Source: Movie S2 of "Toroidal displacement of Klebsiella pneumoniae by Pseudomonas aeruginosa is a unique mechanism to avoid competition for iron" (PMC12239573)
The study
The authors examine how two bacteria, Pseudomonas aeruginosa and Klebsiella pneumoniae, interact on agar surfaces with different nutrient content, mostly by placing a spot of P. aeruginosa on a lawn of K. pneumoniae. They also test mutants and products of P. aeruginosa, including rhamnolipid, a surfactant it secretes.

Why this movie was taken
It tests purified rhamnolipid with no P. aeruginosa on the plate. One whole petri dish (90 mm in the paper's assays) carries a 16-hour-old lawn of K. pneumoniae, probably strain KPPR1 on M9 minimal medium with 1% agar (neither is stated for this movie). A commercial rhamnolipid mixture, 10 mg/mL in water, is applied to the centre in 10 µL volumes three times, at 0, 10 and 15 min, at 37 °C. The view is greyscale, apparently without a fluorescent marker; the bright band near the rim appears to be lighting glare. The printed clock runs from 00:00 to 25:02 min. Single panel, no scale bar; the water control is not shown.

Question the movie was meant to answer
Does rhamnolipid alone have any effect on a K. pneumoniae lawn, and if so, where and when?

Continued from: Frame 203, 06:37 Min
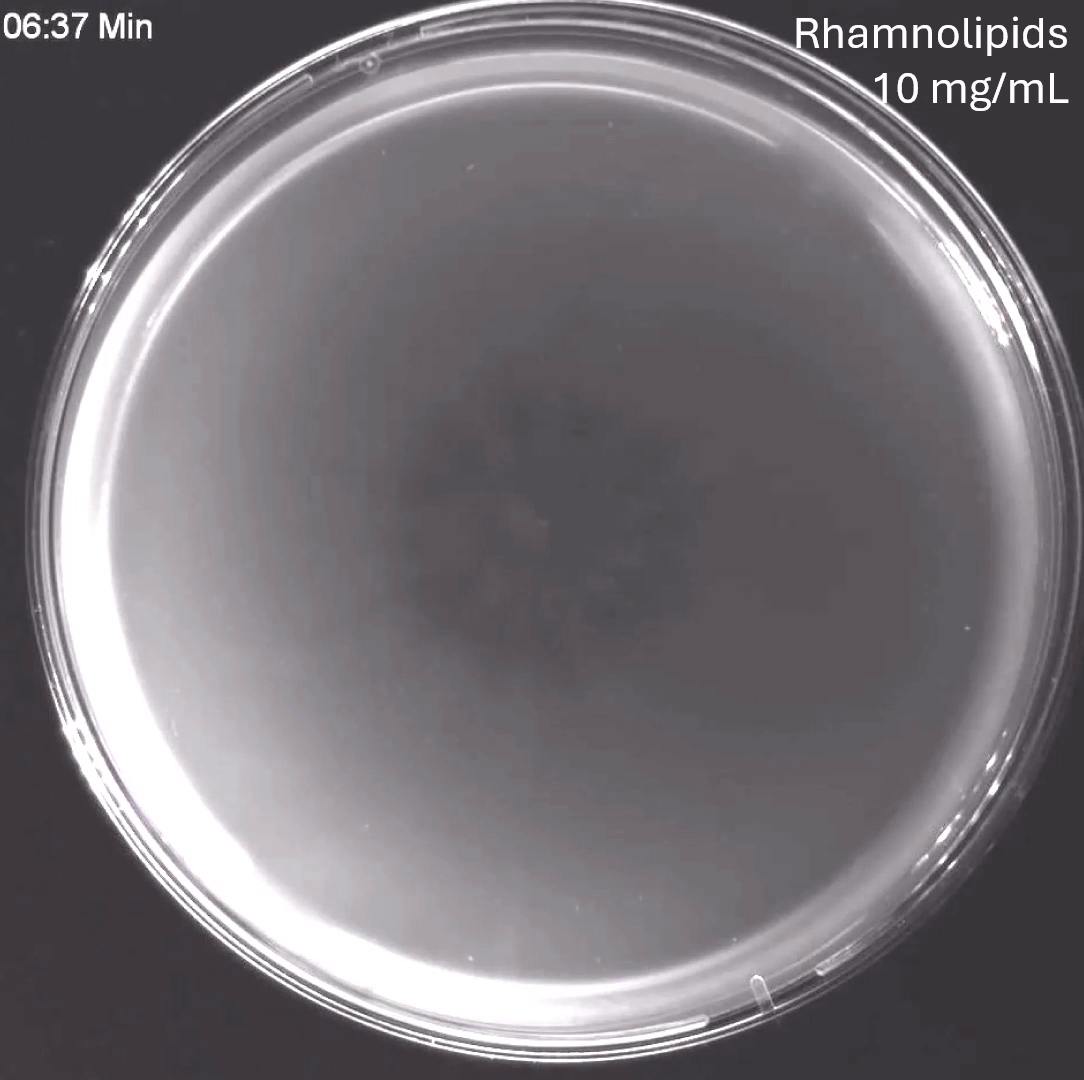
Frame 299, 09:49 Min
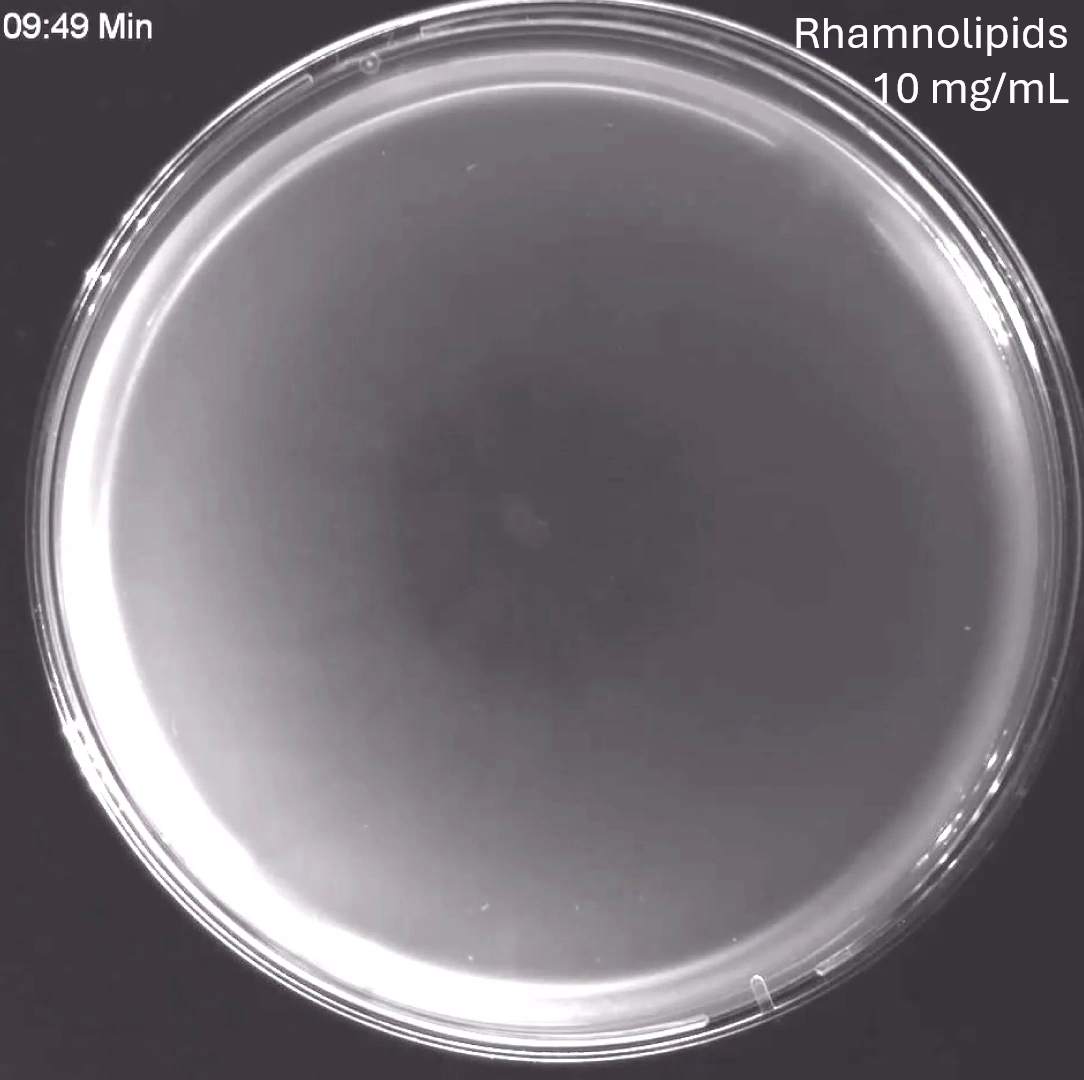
The treated zone has nearly stalled: its edge stays about 27 mm across, by my estimate, while the remaining paler patches between the fingers keep fading and the scalloped margin softens. The surface-tension gradient from the first dose is probably spent, because rhamnolipid has diluted, soaked into the gel or evened out along the surface. Slow sideways seepage, with loosening or lysis of leftover *Klebsiella*, could still be smoothing the interior. A stalled edge does not exclude killing, since diffusion would now add well under a millimetre.

The dark zone does not close again, so the lawn is not visibly relaxing or flowing back. That somewhat weakens brief wetting as the cause, although a lingering liquid layer could look the same.

One small pale mark persists near the centre. It lies close to the mark seen before treatment, so it is more likely a lid reflection than surviving cells. The outer lawn is unchanged.

The second dose, due at 10 min, should show whether surfactant supply limits the spread.

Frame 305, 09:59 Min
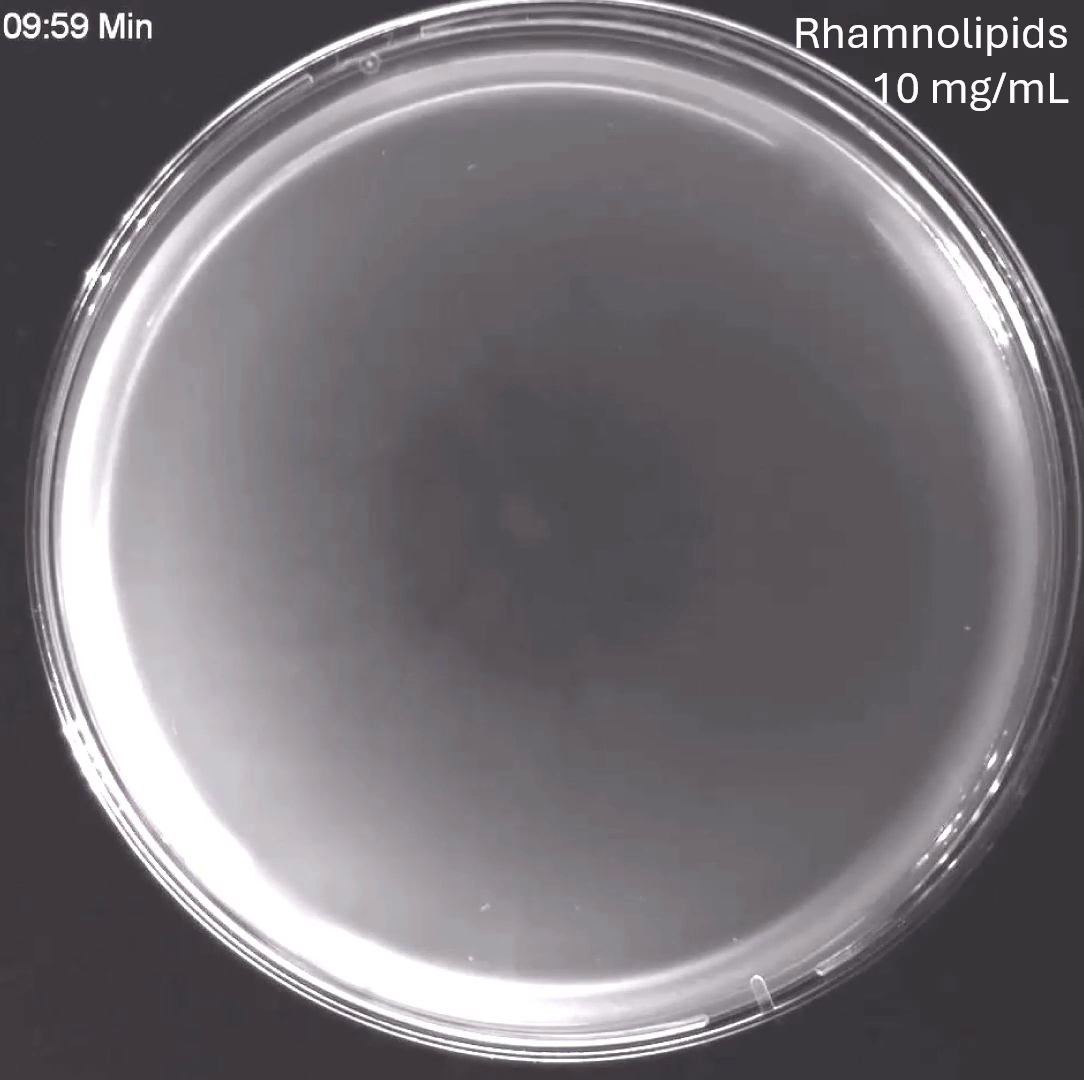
The treated *Klebsiella* lawn has not visibly changed in these ten seconds. The dark zone keeps its roughly 27 mm width and soft scalloped edge, with no new fingers, so the first dose seems to have done nearly all its moving. The second has not visibly arrived: the lid's rings are still in place, with no pipette tip or fresh drop.

The outer lawn also keeps its brightness on every side, so no thin front of displaced or lysing cells is crossing it. Slow lysis or seepage inside the zone could not show over so short a time.

This is therefore the baseline for the second dose. If a spent surface-tension gradient stopped the spread, fresh rhamnolipid should push the edge outward within tens of seconds, as the first did. If the capsule-rich film beyond the edge is what resists, the margin should barely move.

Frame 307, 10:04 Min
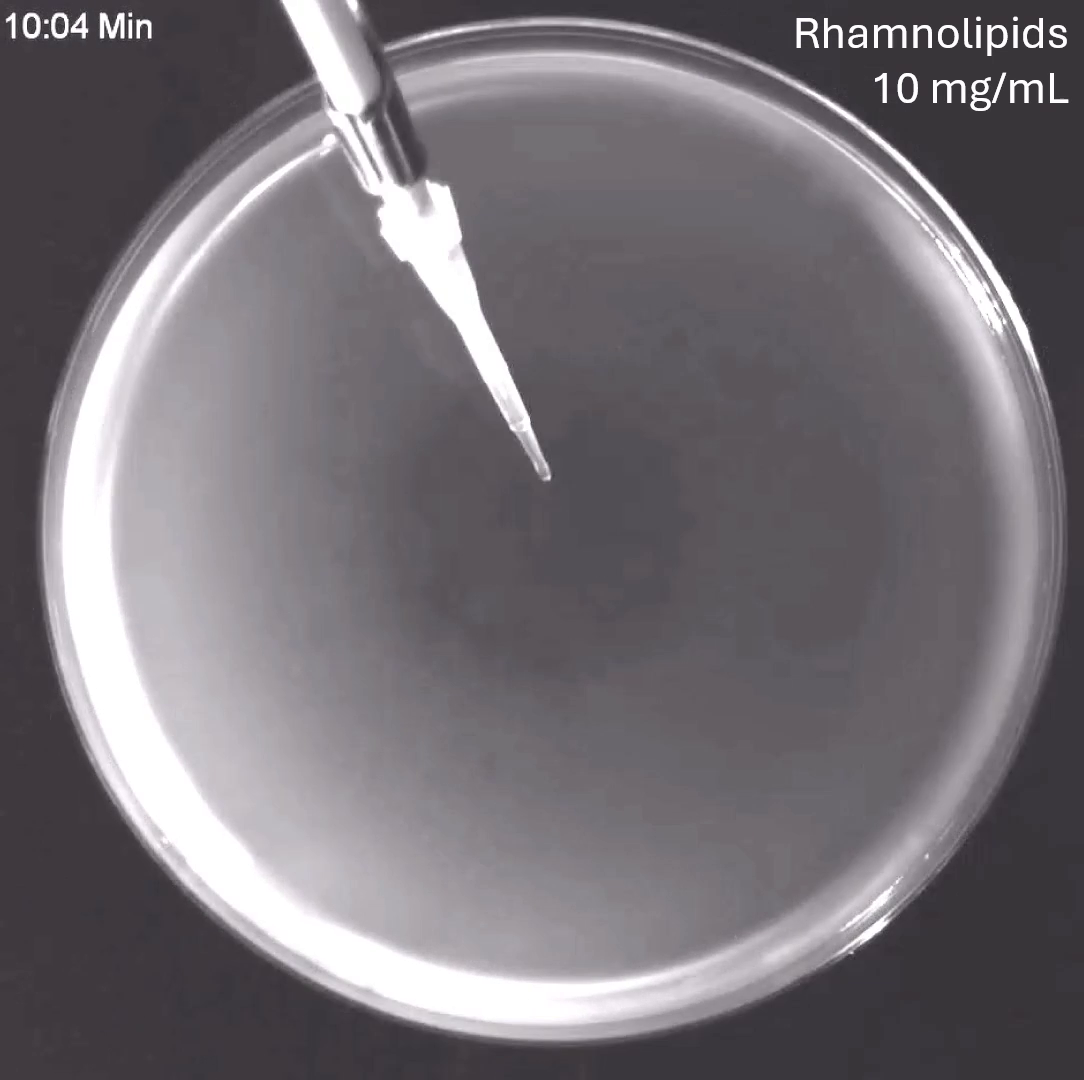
The treated *Klebsiella* zone has held its shape over these five seconds, and the second rhamnolipid dose is only now arriving. The lid is off and the pipette tip is over the dark zone near its centre, but no drop, wet patch or new finger is visible on the cells.

The dark zone stays in place with the lid removed, so it belongs to the lawn or agar and is not fogging on the lid. The small pale mark near the centre has gone with the lid, which supports its being a reflection and not surviving cells.

This drop will meet a different surface from the first. If rhamnolipid from the first dose still coats the zone, surface tension there is already low, so the new drop should generate little pull inside it and act mainly at the margin, against untreated lawn. If that rhamnolipid has soaked away, a gradient could form again from the centre.

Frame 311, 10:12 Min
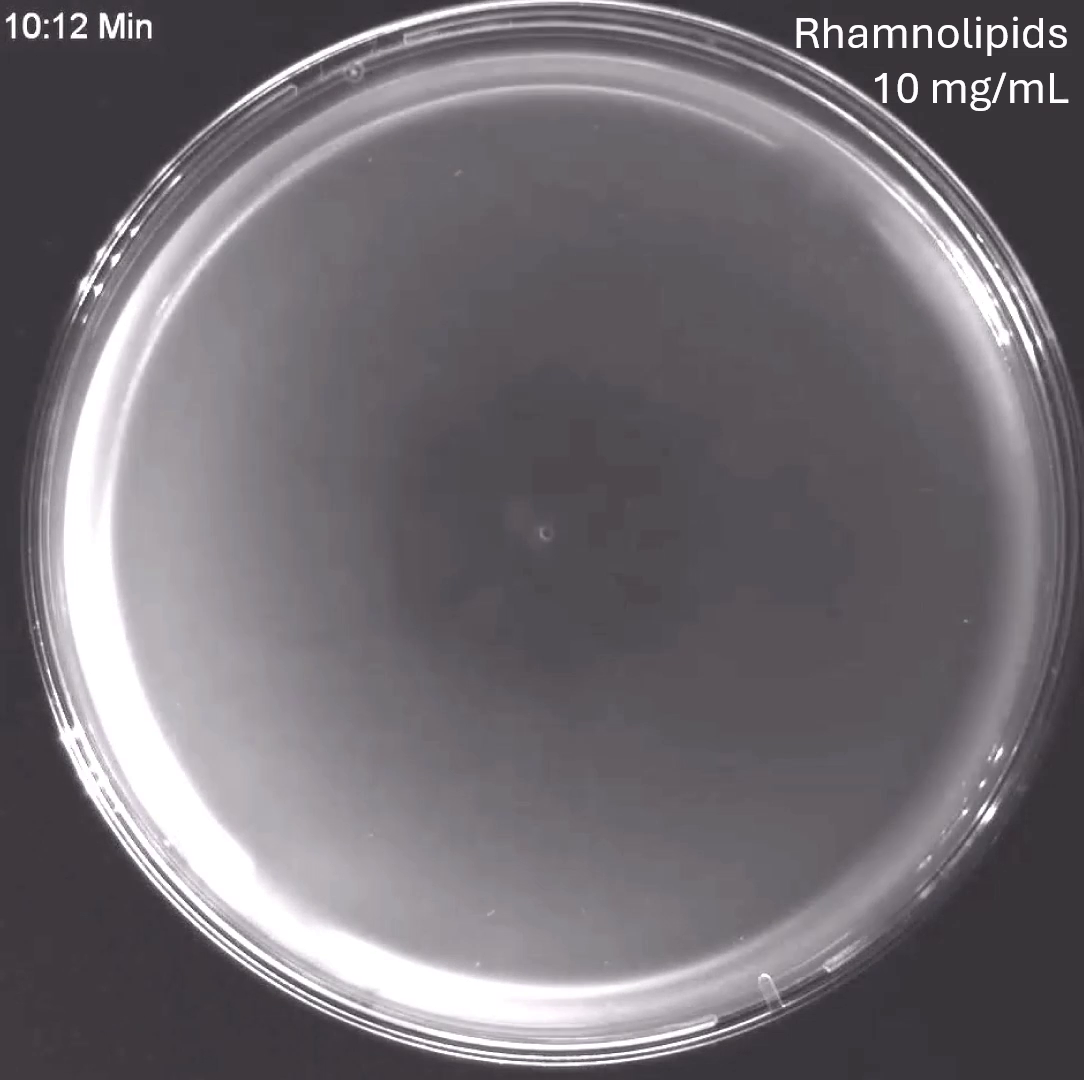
The second rhamnolipid dose has just reached the treated zone, without yet visibly moving more of the *Klebsiella* lawn. At 10:07 a bead of liquid hung from the tip over the dark zone, and by 10:12 the pipette had gone and the lid was back; the landing itself is not seen. A bright ring about 1 mm across now sits where the tip pointed, probably a bubble stabilised by the surfactant, like the one after the first dose. The zone stays about 27 mm across, by my estimate, with no new fingers or ridge.

Apart from its bubble the drop leaves no clear footprint, whereas a patch of about 6 mm followed the first dose. Liquid may spread thinly at once over a surface already coated with surfactant and stripped of some cells or capsule, or the drop may simply be hard to see against the dark zone. The lid's pale reflection has returned beside the bubble, so neither spot is surviving cells.

At most five seconds have passed since delivery. The first dose also looked inactive that early, so this does not yet show that the margin resists.

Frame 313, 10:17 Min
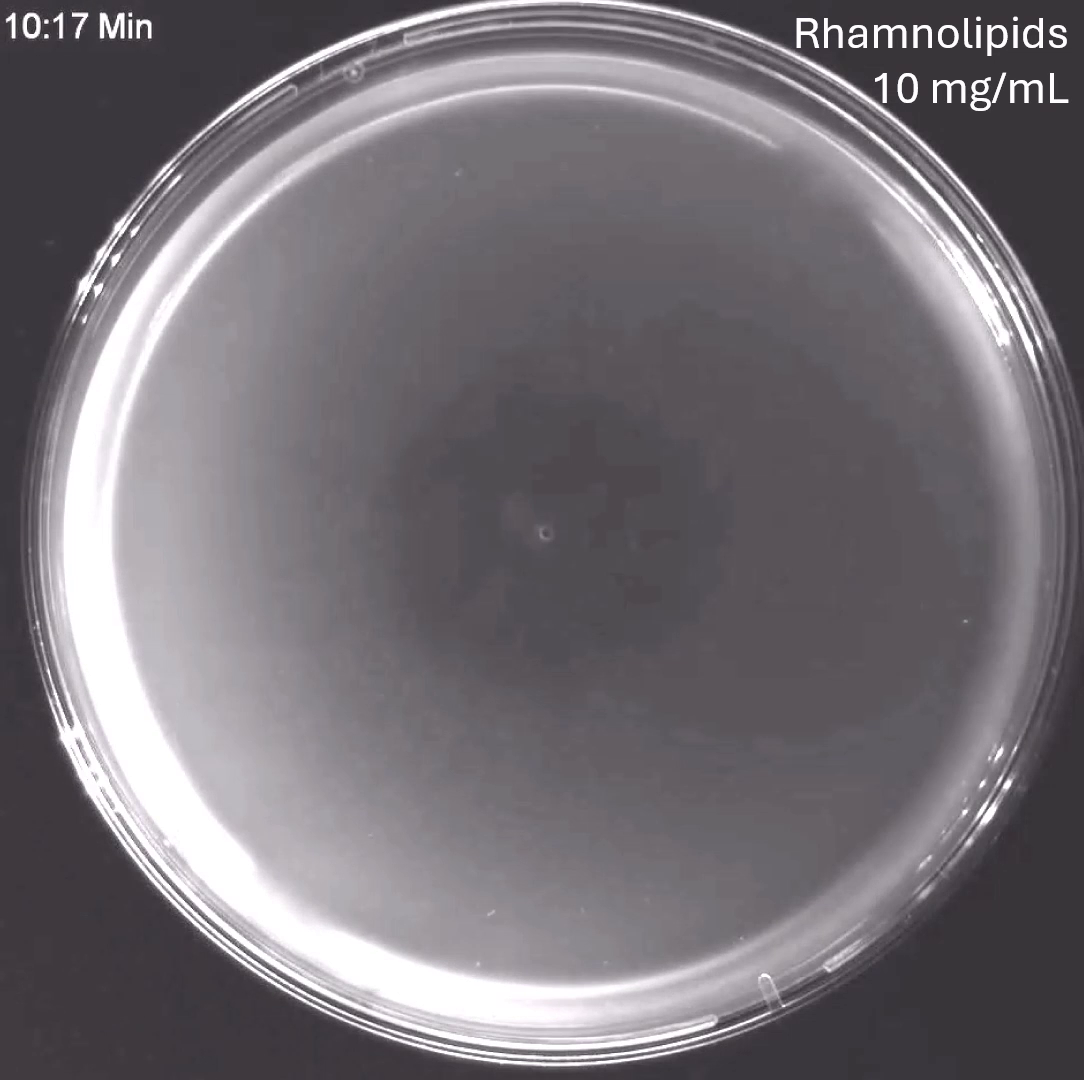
The *Klebsiella* lawn shows no definite response to the second rhamnolipid dose, at most ten seconds after delivery. The dark zone looks slightly crisper and perhaps a millimetre or so wider on its dimmer side. However, the outer lawn brightens on every side over the same five seconds, probably as the hand withdraws, so the change in lighting could shift that soft edge by as much. No fresh fingers or pale ridge of pushed-up cells accompany it, and the broad darker area beyond the zone is shading, not a travelling front.

The bubble keeps its place, so no strong flow is carrying it outward. If the margin really is starting to move, new surfactant has probably crossed the already wetted centre quickly and begun pulling on untreated film at the edge. Lysis is unlikely to thin a new rim of lawn this fast. The first dose's fingers appeared 15 to 20 seconds after delivery, so the next half minute is the fairer test.

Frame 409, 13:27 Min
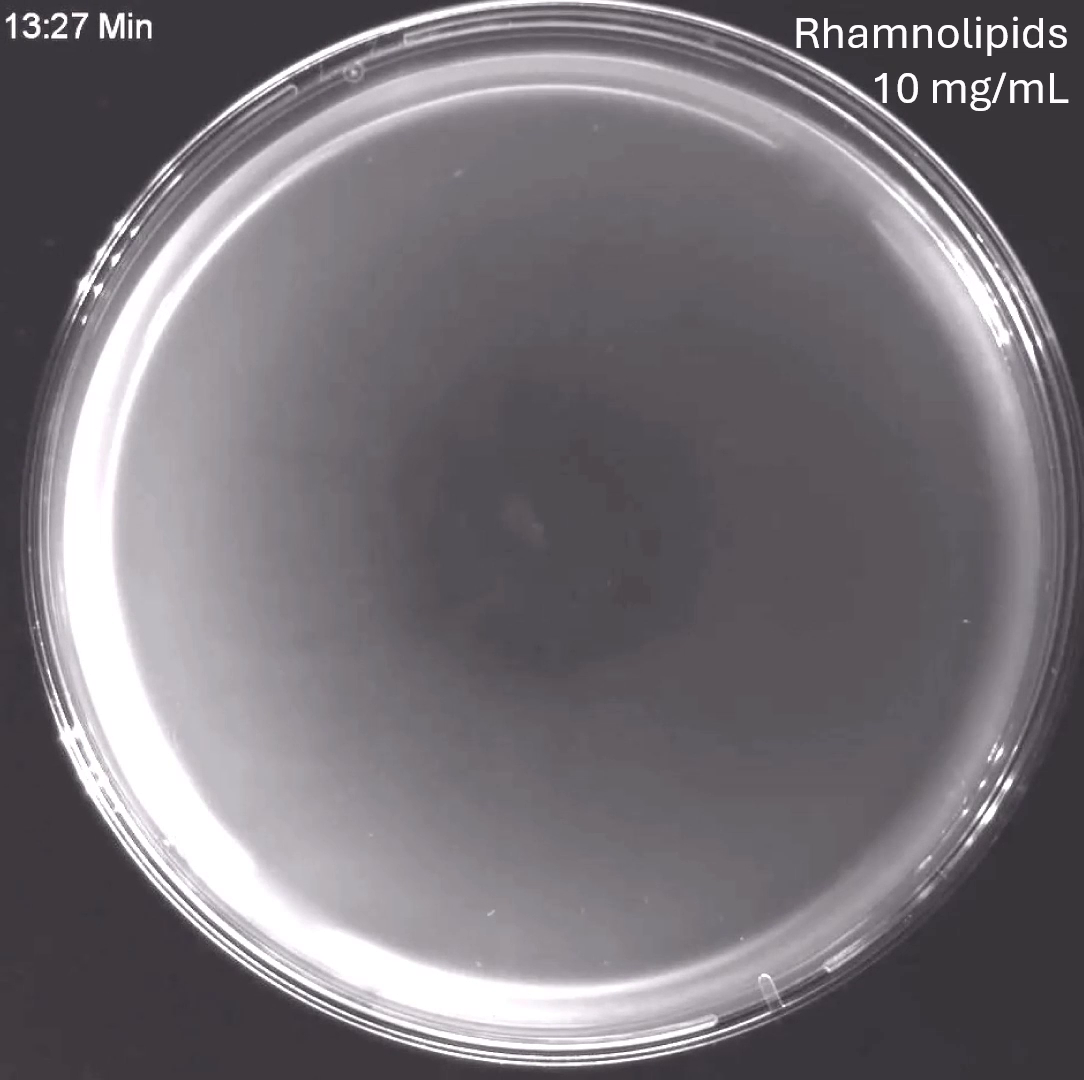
The second rhamnolipid dose has not visibly pushed the *Klebsiella* lawn any further, but the zone's interior is becoming more uniform. Three minutes on, the dark zone is still about 27 mm across, by my estimate, with a soft edge and no new fingers, whereas the first dose opened fingers across 20 mm within 40 seconds. The slight widening I suspected at 10:17 did not continue, so it was probably lighting.

From about 12:00 the paler patches left just inside the better-lit margin fade, while the lawn outside keeps its brightness. Fresh liquid may be wetting, loosening or lysing cells that the first fingers bypassed, although slow seepage from the first dose could do the same.

Supply alone therefore does not seem to limit the spread. Rhamnolipid from the first dose may already coat the zone, and even the lawn beyond as an unseen film, leaving little tension difference to pull fluid. Alternatively, the intact capsule-rich lawn may resist at the margin.

The second drop's bubble bursts between 11:34 and 11:42 without any visible movement of the margin, leaving only the lid's reflection beside its site.

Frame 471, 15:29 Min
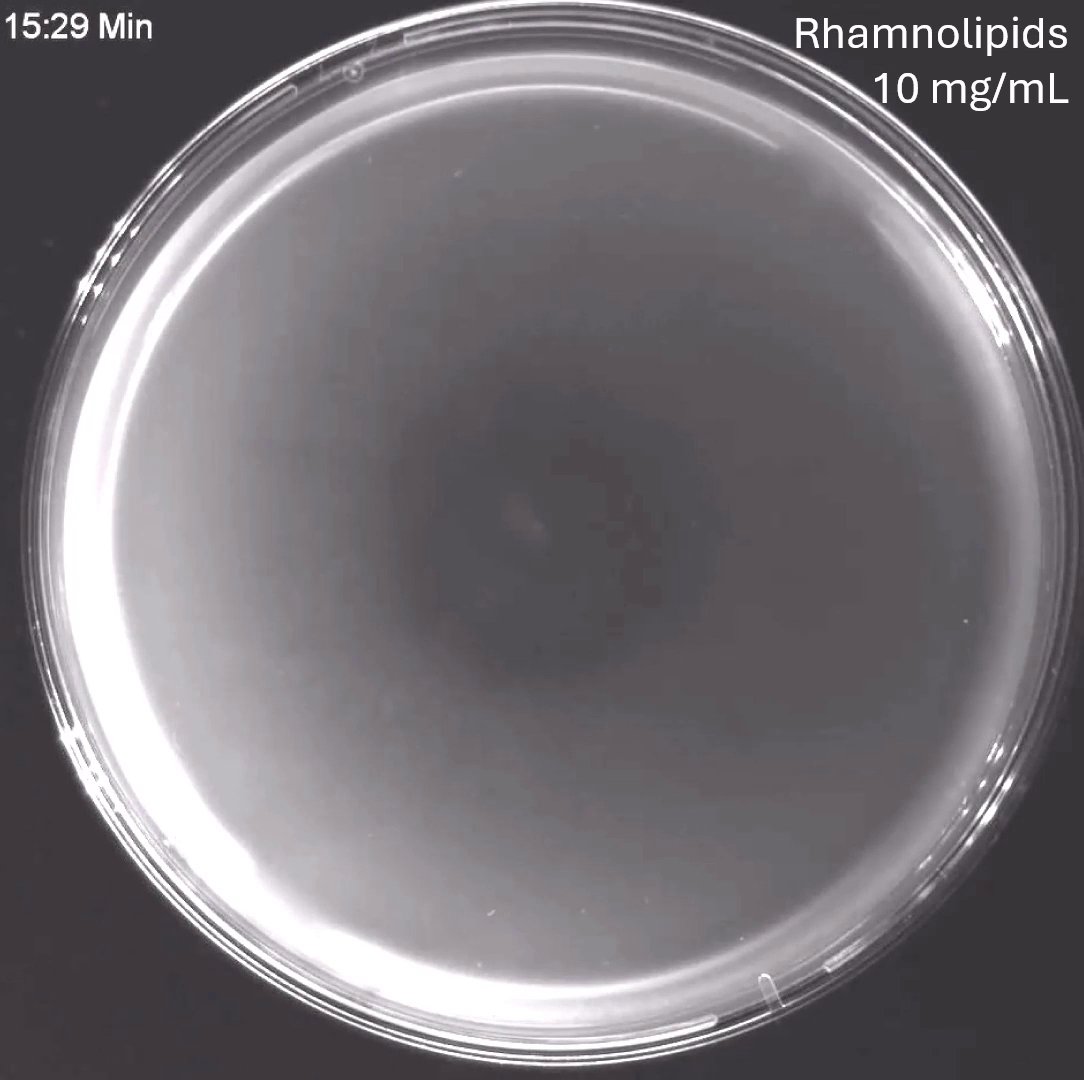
The treated *Klebsiella* zone keeps its size while its interior goes on evening out, now more than five minutes after the second rhamnolipid dose. It remains about 27 mm across, by my estimate, with no new fingers or pale ridge. A late, fast response to that dose, on the scale of the first, now looks unlikely.

The last paler patches inside the better-lit margin become harder to see, and the remaining lobes soften into a rounder outline; any outward creep is too small to separate from the shading. Rhamnolipid diffusing sideways from the old fingers, over a few tenths of a millimetre, could do both, either loosening or lysing cells there. Slow fluid levelling would look similar. The zone does not refill, so whatever thinned or cleared the lawn is lasting, which further weakens brief wetting as the cause.

The third dose, due at 15 min, is not seen arriving. The lid and rim glints keep their positions, so it has probably not been given yet.

